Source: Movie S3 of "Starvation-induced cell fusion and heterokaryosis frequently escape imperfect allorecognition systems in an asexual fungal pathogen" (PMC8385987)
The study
The authors pair spores of this asexual plant pathogen under starvation, where conidia and germlings can fuse through thin bridges called conidial anastomosis tubes (CATs). They follow the fused cells and their nuclei by live imaging, and test what autophagy does in them.

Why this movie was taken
It is part of the autophagy experiments. It shows a self-fusion, meaning both partners are the same strain (Ls.17 background, with working autophagy genes). Histone H1-mCherry (red) marks nuclei; sGFP-Atg8 (green) reports the autophagy protein Atg8, which is needed to form autophagosomes. Four panels, apparently: red alone (top left), green alone (top right), red and green merged (bottom left), and the merge over transmitted light (bottom right). The printed clock runs from 00:00 to 03:10, read as hours:minutes; this fits 20 frames at the stated 10 min interval. Widefield epifluorescence at 24 °C; no scale bar in the frames.

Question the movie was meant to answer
After two cells fuse, where is Atg8 relative to the nuclei over time, and what happens to each nucleus?

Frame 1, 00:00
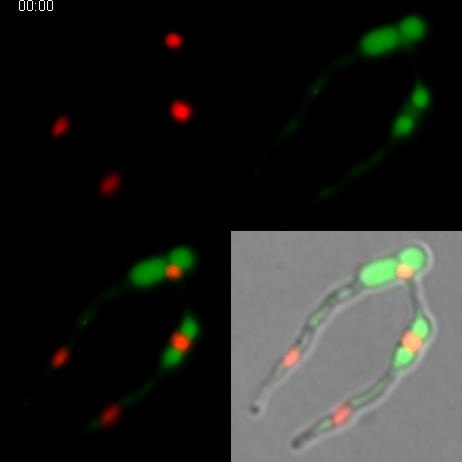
Two germlings of one *Verticillium dahliae* strain are joined by a thin conidial anastomosis tube running between their swollen conidial bodies, and each has also extended a germ tube. Such bridges can let cytoplasm and organelles, including nuclei, pass between partners. Autophagy normally wraps cargo in Atg8-bearing autophagosomes and delivers it to the vacuole; starvation stimulates this, recycling material when no food is available. The experiment asks whether any nucleus in the shared cell becomes a target of this machinery.

For now, four nuclei are intact, marked by compact H1-mCherry: one in each conidium and one in each germ tube, with none in the bridge. *V. dahliae* hyphal compartments hold one nucleus each, divided by septa (PMC7762394), so the germ-tube nuclei are probably walled off and only the two conidia truly share a compartment; no wall stain shows this here. The lower conidium's nucleus carries nearly twice the H1-mCherry of any other, as expected if its DNA is already replicated, though focus could contribute.

sGFP-Atg8 fills large, smooth, rounded compartments on either side of each conidial nucleus, probably vacuoles holding sGFP already delivered by autophagy. The germ tubes have much weaker signal, with one small punctum in the upper germling that could be an autophagosome. No nucleus is ringed or filled by Atg8. Because both partners carry both markers, label mixing cannot demonstrate cytoplasmic continuity.

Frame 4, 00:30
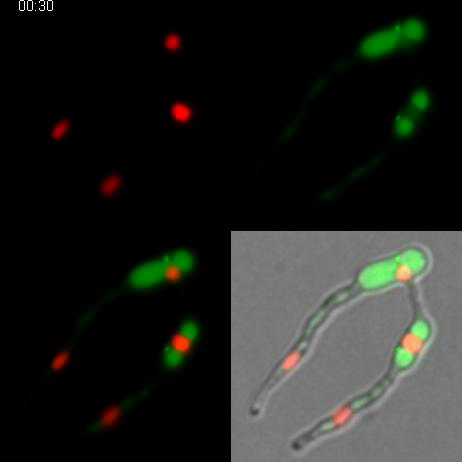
Autophagy has briefly concentrated on one nucleus, the one in the upper conidium at the base of the fusion bridge. At 00:20 sGFP-Atg8 formed a bright crescent or partial ring, nearly as wide as this nucleus and cupping the half that faces the interior of the conidium, while the other three nuclei had nothing comparable. The 00:10 picture repeats 00:00, so the structure arose somewhere within those twenty minutes. By 00:30 it had gone, leaving a small punctum between the two vacuole-like compartments, across the conidium from the nucleus, and another at the edge of a compartment in the lower conidium.

In *Aspergillus oryzae*, crescents of Atg8 mature into rings around whole nuclei, and large Atg8 rings there nearly always hold one (PMC3004950). The size and position here fit an autophagosome starting to engage this nucleus, although widefield overlap cannot exclude nearby cytoplasm as the cargo. Its loss within ten minutes could mean fusion with the vacuole or an abandoned membrane that released its Atg8.

The nucleus has not been degraded: its H1-mCherry remains compact, only about a tenth weaker. All four nuclei keep their positions, and none has entered the bridge.

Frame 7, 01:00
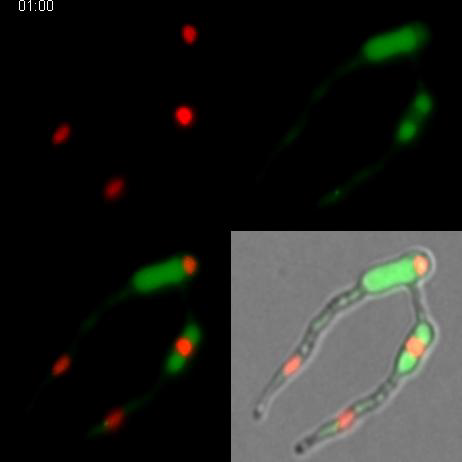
The upper conidium has reorganised: its two vacuole-like compartments have apparently merged into one, and its nucleus has moved. The gap between the compartments was already closing at 00:50, while the nucleus still sat at the base of the bridge. By 01:00 it lay at the conidium's free end, beside a single elongated compartment. Fungal vacuoles readily fuse, and the enlarged vacuole may have displaced the nucleus, although cytoskeletal motors could also have moved it.

This nucleus looked smaller and fainter at 00:50 but is compact and bright again, so the dimming was probably a focus change rather than loss of chromatin. Its survival weakens the idea that the Atg8 structure at 00:20 marked it for immediate destruction.

Autophagosome-like Atg8 puncta come and go in the germ tubes, one now touching the edge of the lower germ-tube nucleus. That could be chance overlap during bulk autophagy. All four nuclei remain intact, and none has crossed the bridge.

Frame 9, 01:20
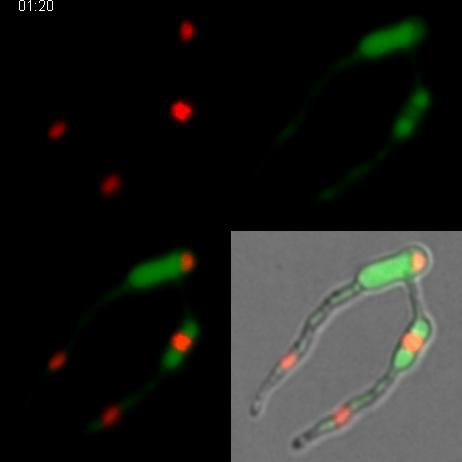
The lower conidium's nucleus may be preparing to divide, while the rest of the fused pair stays settled. At 01:20 its H1-mCherry outline is broader and more angular, and its total signal is about a tenth higher than in any earlier frame, although two of the other three nuclei look dimmer in the same frame; a general focus or brightness change therefore does not explain it well. This nucleus has carried nearly twice the H1-mCherry of the others from the start, so the new shape could be already replicated chromatin starting to condense. Pressure from the vacuoles on either side remains possible, and no mitotic figure can be resolved.

No nucleus is being degraded or moved between partners, and neither germ tube lengthens measurably, as expected when starved cells have little material for growth. The Atg8 punctum touching the lower germ-tube nucleus had gone by 01:10, and this nucleus kept its compact H1-mCherry. Such a short contact without chromatin loss favours a passing autophagosome carrying other cargo, though 10 min sampling could miss a small bite of nuclear material. In the upper conidium the merged compartment persists and the nucleus stays against the free end, so the rearrangement was not a passing fluctuation.

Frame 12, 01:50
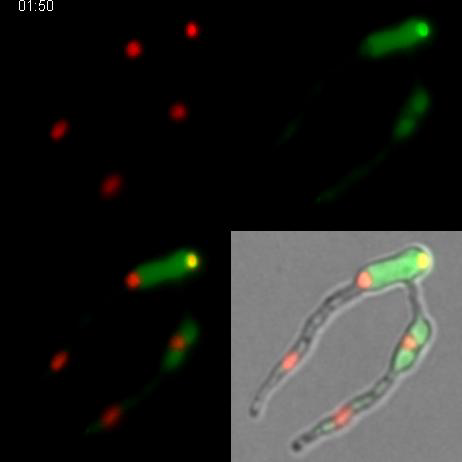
The fused cell has gained a nucleus by mitosis and moved it to the other partner, and autophagy now appears to target the recipient's own nucleus. The lower conidium's single broad nucleus was replaced at 01:30 by two smaller ones, one already at the bridge mouth; together they carry about nine tenths of the parent's earlier H1-mCherry, as a division predicts. By 01:40 the bridge mouth was empty and a stretched nucleus lay alongside the upper vacuole-like compartment; by 01:50 it had rounded up at the germ-tube end. The simplest reading is passage of a daughter through the bridge within ten minutes, probably motor-driven or carried by flow, which would show that the cytoplasms are continuous. Other *V. dahliae* fusions behave the same way: crossing always followed division, began within about 5 min of mitosis and was usually complete in 10–20 min (PMC8139932).

The resident nucleus at the upper conidium's free end condensed by 01:30: its H1-mCherry became smaller and about 40% brighter at its peak while its total stayed the same. At 01:50 intense sGFP-Atg8, as wide as this nucleus and centred on it, covers it and no other, suggesting an autophagosome around it. Its H1-mCherry total has not fallen, so degradation is not yet shown. A punctum on the upper germ-tube nucleus at 01:40 was transient.

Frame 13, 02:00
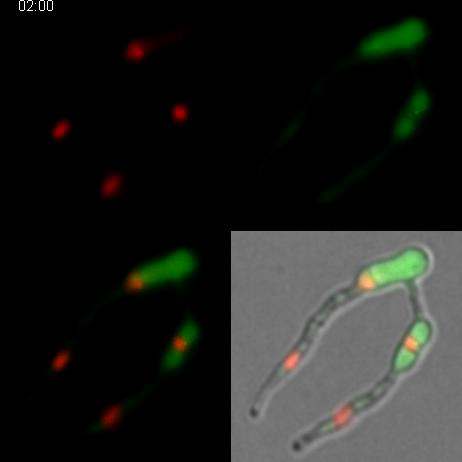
The autophagy machinery appears to have eliminated the upper conidium's resident nucleus. Within ten minutes, both its compact H1-mCherry and the intense sGFP-Atg8 covering it disappeared from the free end, leaving four compact nuclei. H1-mCherry, absent from the large sGFP-filled compartment until now, streaks faintly through it, while the lower conidium's compartments gain none. The most likely sequence is that an autophagosome enclosed the nucleus and fused with the vacuole, releasing histone reporter into its lumen as chromatin broke down. In *Aspergillus oryzae*, an Atg8 ring around a nucleus vanished in the same way, followed by spread of labelled histone through the vacuole (PMC3004950). This also supports calling the compartment a vacuole. The fusion step itself fell between frames, and direct vacuolar engulfment remains possible.

The incoming daughter nucleus persists at the germ-tube end, so the recipient seems to have exchanged its own nucleus for the partner's. Its broader, hazier outline and partial overlap with sGFP could reflect vacuolar H1-mCherry beside it. Fusion of the resident nucleus with it is unlikely, because its H1-mCherry total did not rise, and nuclear fusion was not seen in other *V. dahliae* pairs (PMC8139932). The other three nuclei remain intact, suggesting selective removal.

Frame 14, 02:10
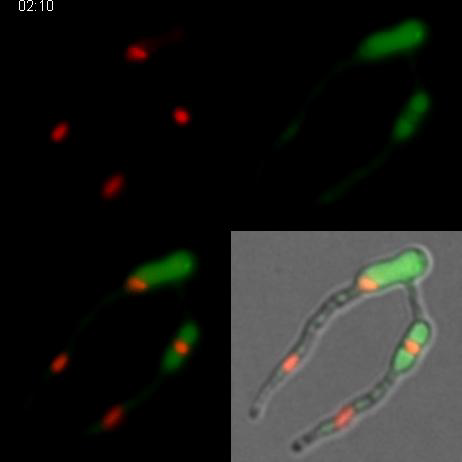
The upper conidium now holds one healthy-looking replacement nucleus beside a vacuole that still contains what are probably the remains of the old one. No compact nucleus has reappeared at the free end, and faint H1-mCherry still trails through the sGFP-filled compartment at the same strength. This persistence makes a brief focus loss at 02:00 unlikely and supports degradation, with the reporter lingering in the lumen. The patch of mixed signal beside the incoming nucleus has faded, probably as released reporter spread out, since the vacuole as a whole has lost none.

The incoming nucleus has sharpened into a compact wedge between vacuole and cell wall, without a distinct Atg8 ring. Its haze at 02:00 therefore probably came from neighbouring vacuolar reporter or focus, not from damage. A small Atg8 punctum near the free end could be a new autophagosome, but no nucleus lies there, so it more likely carries other cargo. The other three nuclei remain intact and essentially in place, consistent with selective removal.

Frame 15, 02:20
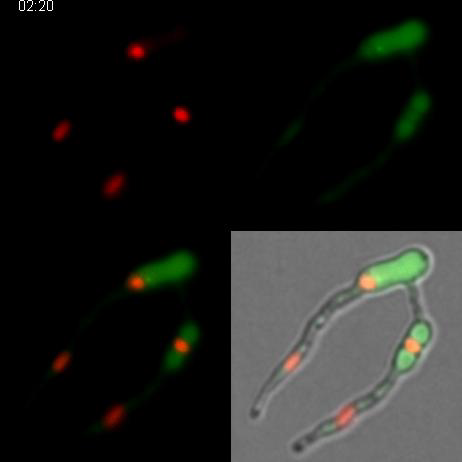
The replacement nucleus has settled in the upper conidium: its H1-mCherry has gone from a wedge to a compact, round, bright spot at the germ-tube end of the vacuole. This probably reflects the nucleus relaxing or turning in the narrow space beside the vacuole, and its strong histone signal gives no sign of chromatin loss.

The Atg8 punctum at the free end has gone, and another now lies close to this nucleus, over the adjoining end of the vacuole. With 10 min sampling, it could be a new autophagosome or the same one moved. It neither rings nor covers the nucleus as Atg8 did the resident nucleus at 01:50, so bulk autophagy delivering other cargo is the likelier reading, though early targeting cannot be excluded.

Faint H1-mCherry still trails through the vacuole, so clearance of the old nucleus's reporter is slower than its breakdown. The other three nuclei remain intact.

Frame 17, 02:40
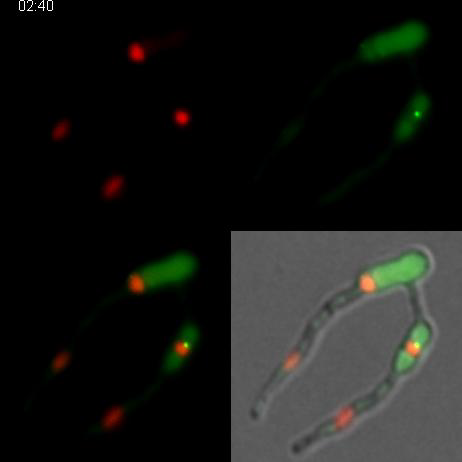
Autophagy is now active beside the nucleus that stayed in the lower conidium after division. A faint sGFP-Atg8 punctum lay at its germ-tube-facing edge at 02:30. By 02:40 a much brighter one overlapped the opposite, bridge-facing side, where the nucleus meets the neighbouring vacuole. Their opposite positions suggest two separate sites, although 10 min sampling cannot exclude movement around the nucleus. The bright one could be an assembly site where Atg8 gathers before an autophagosome membrane expands. It is less than half the nucleus's width, unlike the signal that covered the upper conidium's resident nucleus at 01:50, and the H1-mCherry remains compact and bright. Bulk autophagy in the little cytoplasm left between two vacuoles is therefore at least as likely as nuclear targeting.

In the upper conidium, the punctum near the replacement nucleus had gone by 02:30 while this nucleus stayed compact, which weakens the early-targeting reading. Faint H1-mCherry still lingers in the vacuole. All four nuclei survive, although the upper germ-tube nucleus looks dimmer without any Atg8 on it, perhaps from focus.

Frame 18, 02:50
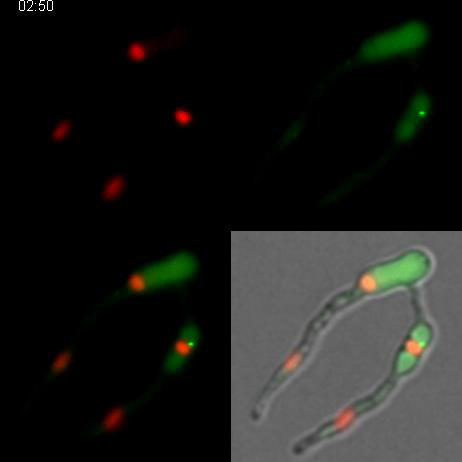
Autophagy holds its position against the lower conidium's nucleus, without yet showing that the nucleus is its cargo. The bright sGFP-Atg8 punctum now lies at the nuclear margin, in the narrow cytoplasm between nucleus, bridge-facing vacuole and cell wall. It is about as bright as at 02:40 and has shifted outward by only a fifth of the nucleus's width, so it is probably one structure that has lasted ten minutes. It remains small and shows no ring, while the nucleus keeps bright, compact H1-mCherry. In yeast, Atg8 assembly sites are anchored at the vacuole (PMC6899017), which would fit this position and bulk cargo. The reduced overlap does not settle it, because contact with the nuclear envelope lies below widefield resolution.

In the upper conidium, the replacement nucleus stays round and bright, with only a faint Atg8 speck nearby in the germ-tube neck. The vacuole's H1-mCherry trail is undiminished, so the old nucleus's reporter is not being cleared at any visible rate. All four nuclei persist, and none has entered the bridge.

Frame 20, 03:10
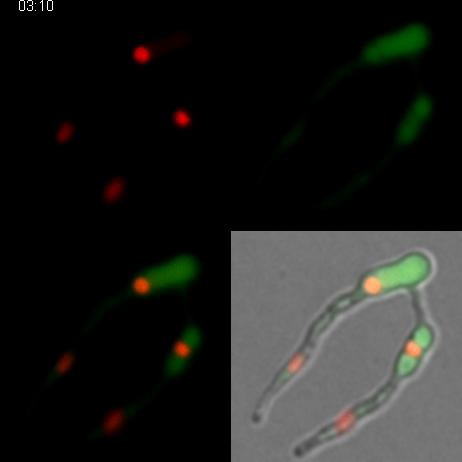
Autophagy flared across the fused pair and then subsided without removing another nucleus. At 03:00, sGFP-Atg8 formed a body about twice as strong as at 02:50 on the bridge-facing side of the lower conidium's nucleus, partly overlapping it, with smaller puncta beside the upper germ-tube nucleus, in the lower germ tube and at the upper conidium's free end. The structure on the lower nucleus has probably been growing since 02:40. None is evident at 03:10, which fits autophagosomes fusing with vacuoles or shedding Atg8, though a focus change could hide some.

The lower conidium's nucleus keeps compact, bright H1-mCherry throughout, so any removal was at most a small piece of it; bulk cargo remains likelier. The two germ-tube nuclei have dimmed, the upper one to about 60% of its starting H1-mCherry, but stay compact and free of Atg8 cover; focus or slow reporter loss could explain this.

The replacement nucleus remains round and bright, while the old nucleus's probable reporter still trails undiminished through the vacuole over an hour after its breakdown. The movie ends with four nuclei, as it began, but through division, probable transfer and loss of one resident: Atg8 contact was common, whereas only the nucleus it covered disappeared.

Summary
Two starved germlings of one *V. dahliae* strain share cytoplasm through an anastomosis tube, while autophagy delivers cargo to vacuoles, where sGFP probably accumulates. At 00:00 each conidium and each germ tube holds one nucleus; the germ-tube nuclei probably sit in separate compartments. At 00:20 a nucleus-sized Atg8 crescent cups the upper conidium's nucleus, then vanishes and the nucleus survives. By 01:00 this conidium's vacuoles have merged and its nucleus lies at the free end. Between 01:20 and 01:30 the lower conidium's nucleus divides, making five nuclei in the pair. One daughter stays; the other is at the bridge mouth at 01:30 and has probably crossed by 01:40. Meanwhile the upper conidium's resident nucleus condenses, and at 01:50 intense Atg8 covers it. By 02:00 that compact nucleus is gone, and H1-mCherry fills the vacuole faintly and undiminished until 03:10, as expected if the nucleus was degraded there. The newcomer becomes round and bright. Atg8 later gathers at the retained daughter (02:30–03:00), which survives. Neither germ tube visibly lengthens.

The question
The movie answers much of it. Most Atg8 signal lies in vacuole-like compartments and brief puncta, several touching nuclei that survive (01:00, 01:40, 02:40, 03:00). The two nucleus-sized Atg8 structures (00:20, 01:50) both formed on the upper conidium's resident nucleus, and only it disappears (02:00), leaving H1-mCherry in the vacuole. The likely incoming nucleus persists, as do its sister and both germ-tube nuclei. The order of Atg8 cover, sudden loss and histone spread through the vacuole matches whole-nucleus autophagy in *Aspergillus oryzae* (PMC3004950). The bridge crossing and vacuolar delivery fell between frames, both partners carry identical markers, and widefield cannot prove enclosure. This pair alone cannot show that autophagy is required; in the study's companion Δ*atg1* self-fusion, two nuclei still shared the recipient conidium 4.5 h after crossing, which supports that it is, from one example.

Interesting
1. Only the lower conidium's nucleus divided, and it carried nearly twice the H1-mCherry of the others from the start, so it may already have replicated its DNA. Crossing in *V. dahliae* always followed division of one partner's nucleus (PMC8139932), so cell-cycle stage may decide which partner donates. The division is fairly certain, the rule a guess. A cell-cycle reporter filmed from before fusion would test it.

2. The resident nucleus condensed at 01:30, before Atg8 covered it and before a fifth nucleus was seen in its conidium: it became narrower than at any earlier time while its total H1-mCherry held steady, so focus alone is unlikely. The companion hyphal movie also shows a compact, bright nucleus before it vanishes into diffuse signal. Condensation may mark a nucleus for removal; confidence is moderate for the compaction, low for the cause. Confocal stacks with a nuclear-envelope marker, in wild type and *atg8* mutants, would show whether compaction precedes or needs autophagy.

3. Atg8 gathered at the retained daughter (02:30–03:00) without removing it, although it was the only nucleus left in its conidium. This could be piecemeal nuclear autophagy or, more likely, bulk autophagy in the narrow cytoplasm between vacuoles; confidence is low. Correlative electron microscopy, with nuclear-envelope and vacuole markers, could distinguish them.

